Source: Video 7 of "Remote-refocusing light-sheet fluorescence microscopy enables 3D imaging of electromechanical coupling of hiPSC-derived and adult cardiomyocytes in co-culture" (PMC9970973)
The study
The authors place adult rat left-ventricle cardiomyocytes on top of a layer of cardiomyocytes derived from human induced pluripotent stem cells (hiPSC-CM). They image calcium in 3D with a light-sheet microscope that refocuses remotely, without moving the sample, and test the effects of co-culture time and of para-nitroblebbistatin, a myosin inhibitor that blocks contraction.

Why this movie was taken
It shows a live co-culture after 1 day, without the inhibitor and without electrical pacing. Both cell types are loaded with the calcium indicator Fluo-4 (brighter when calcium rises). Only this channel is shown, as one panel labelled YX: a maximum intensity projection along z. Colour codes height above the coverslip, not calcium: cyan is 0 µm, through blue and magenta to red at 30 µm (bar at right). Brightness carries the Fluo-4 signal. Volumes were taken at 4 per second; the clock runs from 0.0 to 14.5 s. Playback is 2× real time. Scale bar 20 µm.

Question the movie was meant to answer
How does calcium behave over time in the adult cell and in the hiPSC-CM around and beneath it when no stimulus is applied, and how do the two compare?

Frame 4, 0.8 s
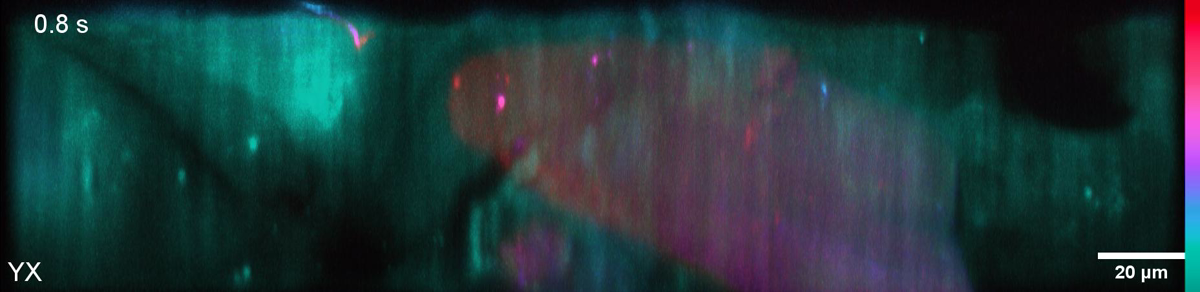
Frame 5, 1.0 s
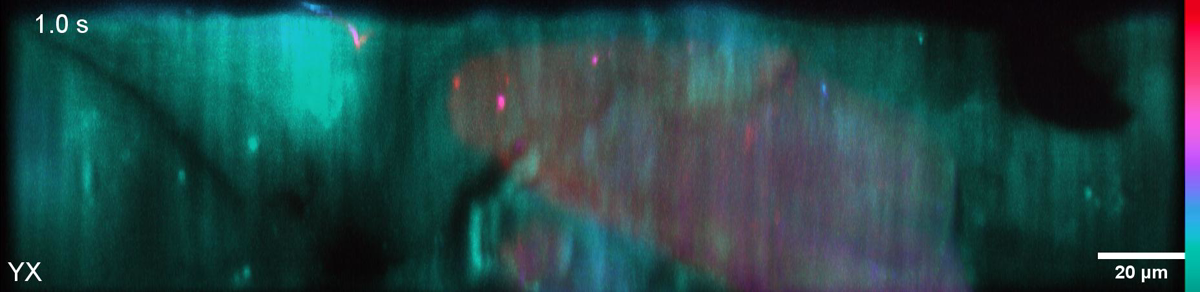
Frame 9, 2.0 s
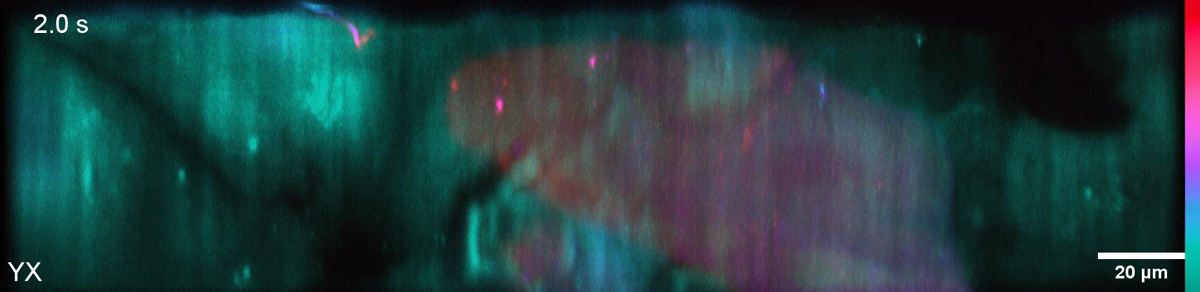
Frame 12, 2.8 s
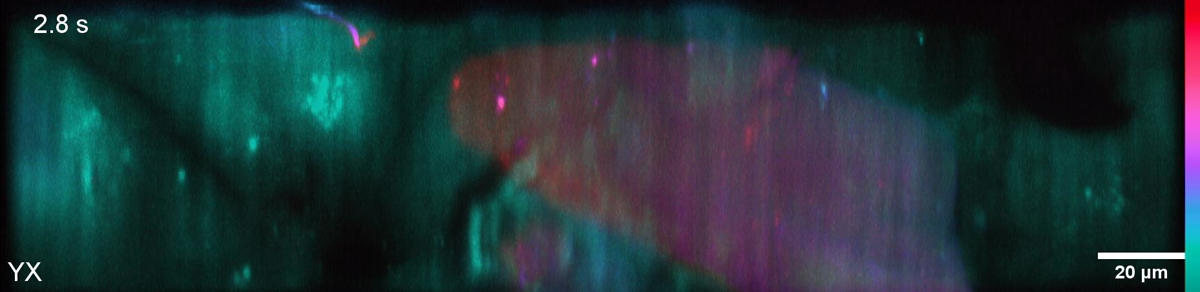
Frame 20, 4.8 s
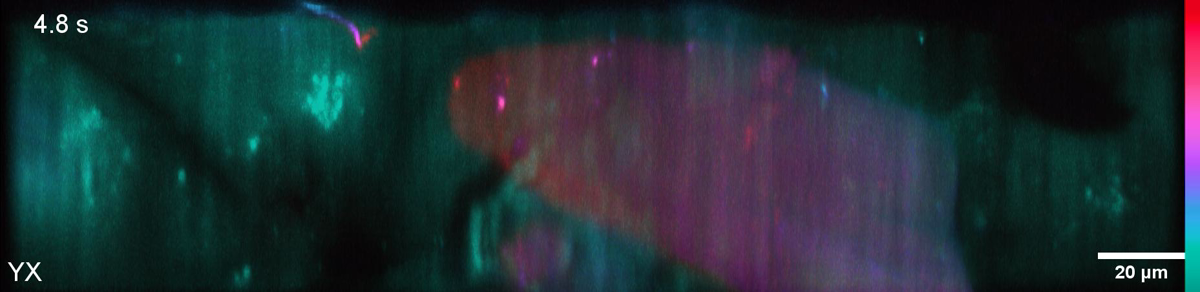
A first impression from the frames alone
Organelle-like patch steps up with the first recorded beat and holds the gain while the cytosol empties. Seen: before the first beat the lobes are faint. By 2.8-5.8 s they are far brighter with the same outline, although the surrounding cytoplasm is almost back to its starting level. After the second beat the patch is fuller still, with the outer lobe extended and gaps filled (7.8-9.2 s), then it thins slightly by 11.2 s. This looks like a leaky store loaded by each beat. Inference: if the layer had already been beating every 5.5 s or so, a store this slow should have been near its plateau at 0.0 s. The low start therefore suggests that the layer was quiet beforehand, or that imaging light started the gain. Mitochondrial or reticular calcium uptake and light-driven dye release or redistribution all remain open. Display saturation hides the true step sizes.

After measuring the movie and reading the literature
One cell's patch brightens once, stays bright
In one stem-cell-derived heart cell, a lacy organelle-like patch became much brighter within a quarter second at the first recorded beat and stayed bright, while the next two beats added only brief flashes; the cause, calcium filling or an effect of the imaging light, was not tested.

What could not be tested comes first: no organelle marker, dark interval, light-dose control or blocker exists in these files, and the event was seen in one cell at one first beat.

In that cell, a lacy patch brightens at the first recorded beat and stays bright. The depth-coded movie clips and is a poor place to measure it. Video 6 is the same acquisition as a single slice, not clipped there between beats; lobes go from about 111 to 183, then 188 after the second beat, while cytosol nearly recovers. A lobe-versus-gap score that ignores smooth haze rises from about 0.3 to 0.95 in the single volume containing the upstroke and holds near 1 for five seconds. A blind scan of that slice passes 7 of 243 overlapping boxes at beat one, the strongest on this patch, and 0 of 247 at beat two.

'Each beat loads it' fails at 2 of 2 later beats. The score pulses to about 1.24 and returns to about 1.0.

The low start matters. A layer already beating every 5.5 s should have begun near 1.0. Either it had rested longer, or light changed the compartment. The beat comes 0.75 s after the first frame, so the film cannot separate them.

Several measurements go against a beat-triggered reading. Only 1 of 4 brightening structures steps cleanly and holds; those in two other cells climb over about five seconds, and nearby puncta keep rising. The score rose slightly before the beat. Fits prefer a light term to beat-integral models in 3 of 3 regions, though they depend on the haze model. Total brightness at matched cytosol is lower after beat one than after beats two and three. The blind scan finds nothing in Video 7 itself.

Motion is unlikely: membrane dye there moved no more than 0.05 pixel and its puncta changed about 5%.

Replication is absent. Video 1, the only fair single-slice comparison, passes 0 of 281 and 0 of 283 boxes, but starts on the tail of an earlier beat. Videos 9 and 11 are depth projections in which the scan is insensitive; Video 11 passes 4 of 291, weakly structured and on or beside the adult cell.

Figure 6c plots a region overlapping this patch, with a shift of about 0.18-0.2 that the authors do not discuss; their light caveat concerns the adult cell. The nearest paper opened reviews beat-by-beat versus slow mitochondrial uptake (PMC11285591). What is left as new is a single held step in one cell. Calcium filling of a dye-containing organelle (about 45%) and a light or dye effect (about 40%) are nearly level.

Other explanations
1) Light-driven calcium or dye release/redistribution, coinciding with or primed by the beat: about 40%. For: start not at steady state; 312 uW at 488 nm; the authors suspect light for the adult baseline; gradual climbs in 2 other cells, old puncta fading and new ones appearing; in 3 of 3 regions a saturating light term fitted better than either beat-integral model (rms 8.2 v 10.1-11.4; 3.7 v 3.9-5.2; 1.7 v 2.1-3.4). Against as sole cause in the main patch: about 0.6 of the score gained in one volume, then flat for 5 s under continued light. Light onset and beat are only 0.75 s apart.
2) Focus or position not restored after contraction (no NBleb): about 10%. Against: CMO shift <=0.05 px there, CMO puncta about +5% and following Fluo-4 (likely bleed-through), YZ centroid moved about 1 display px, depth projection shows the gain too.
3) Clipped haze or display artefact: <3%; the patch persists in the slice not clipped between beats.
4) Leaky store loaded by each beat (staircase): about 2%; no net step at 2 of 2 later beats, 0 of 247 boxes.

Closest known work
Nearest opened: PMC11285591, a review of whether cardiac mitochondria take up calcium beat by beat or accumulate it over several beats. Same question; left as new is only a single step at a first recorded beat, held for seconds with reversible pulses later, in 1 hiPSC-CM with an untargeted dye. PMC8818789 (opened): dihydro-Rhod-2 mitochondrial transients in adult rat myocytes, slower and smaller than cytosolic; reversible, targeted dye. PMC8326789 (opened): beat-to-beat peroxisomal calcium in paced neonatal rat cells, drug-evoked peroxisomal uptake in hiPSC-CM; targeted sensor. PMC6373492 (opened): Fluo-4 AM and perinuclear stores in adult rat myocytes paced at 1 Hz. Titles/abstracts only: PMC7181174 (AM-loaded Mag-Fluo-4 in ER), PMC7771078 (laser injury and calcium in myocardial cells).

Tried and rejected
Patch minus surrounding haze in Video 7: clipping and haze bury the step and make it look like a 3 s climb. Time-course fits: went against the beat-integral models in 3 of 3 regions, but assume a fixed haze factor and the beat follows the first frame by 0.75 s; not decisive. CMO colocalisation: r 0.68 coarse, 0.40 fine between beats, 0.13 against pre-beat CMO; no organelle identified. Drift and focus: no shift large enough found. Map comparison of Videos 1, 9, 11: no lacy step, but Videos 9 and 11 had many changed pixels, diffuse or at edges. Blind box scan: works in Video 6, fails as a positive control in Video 7, so its nulls in depth projections are weak.

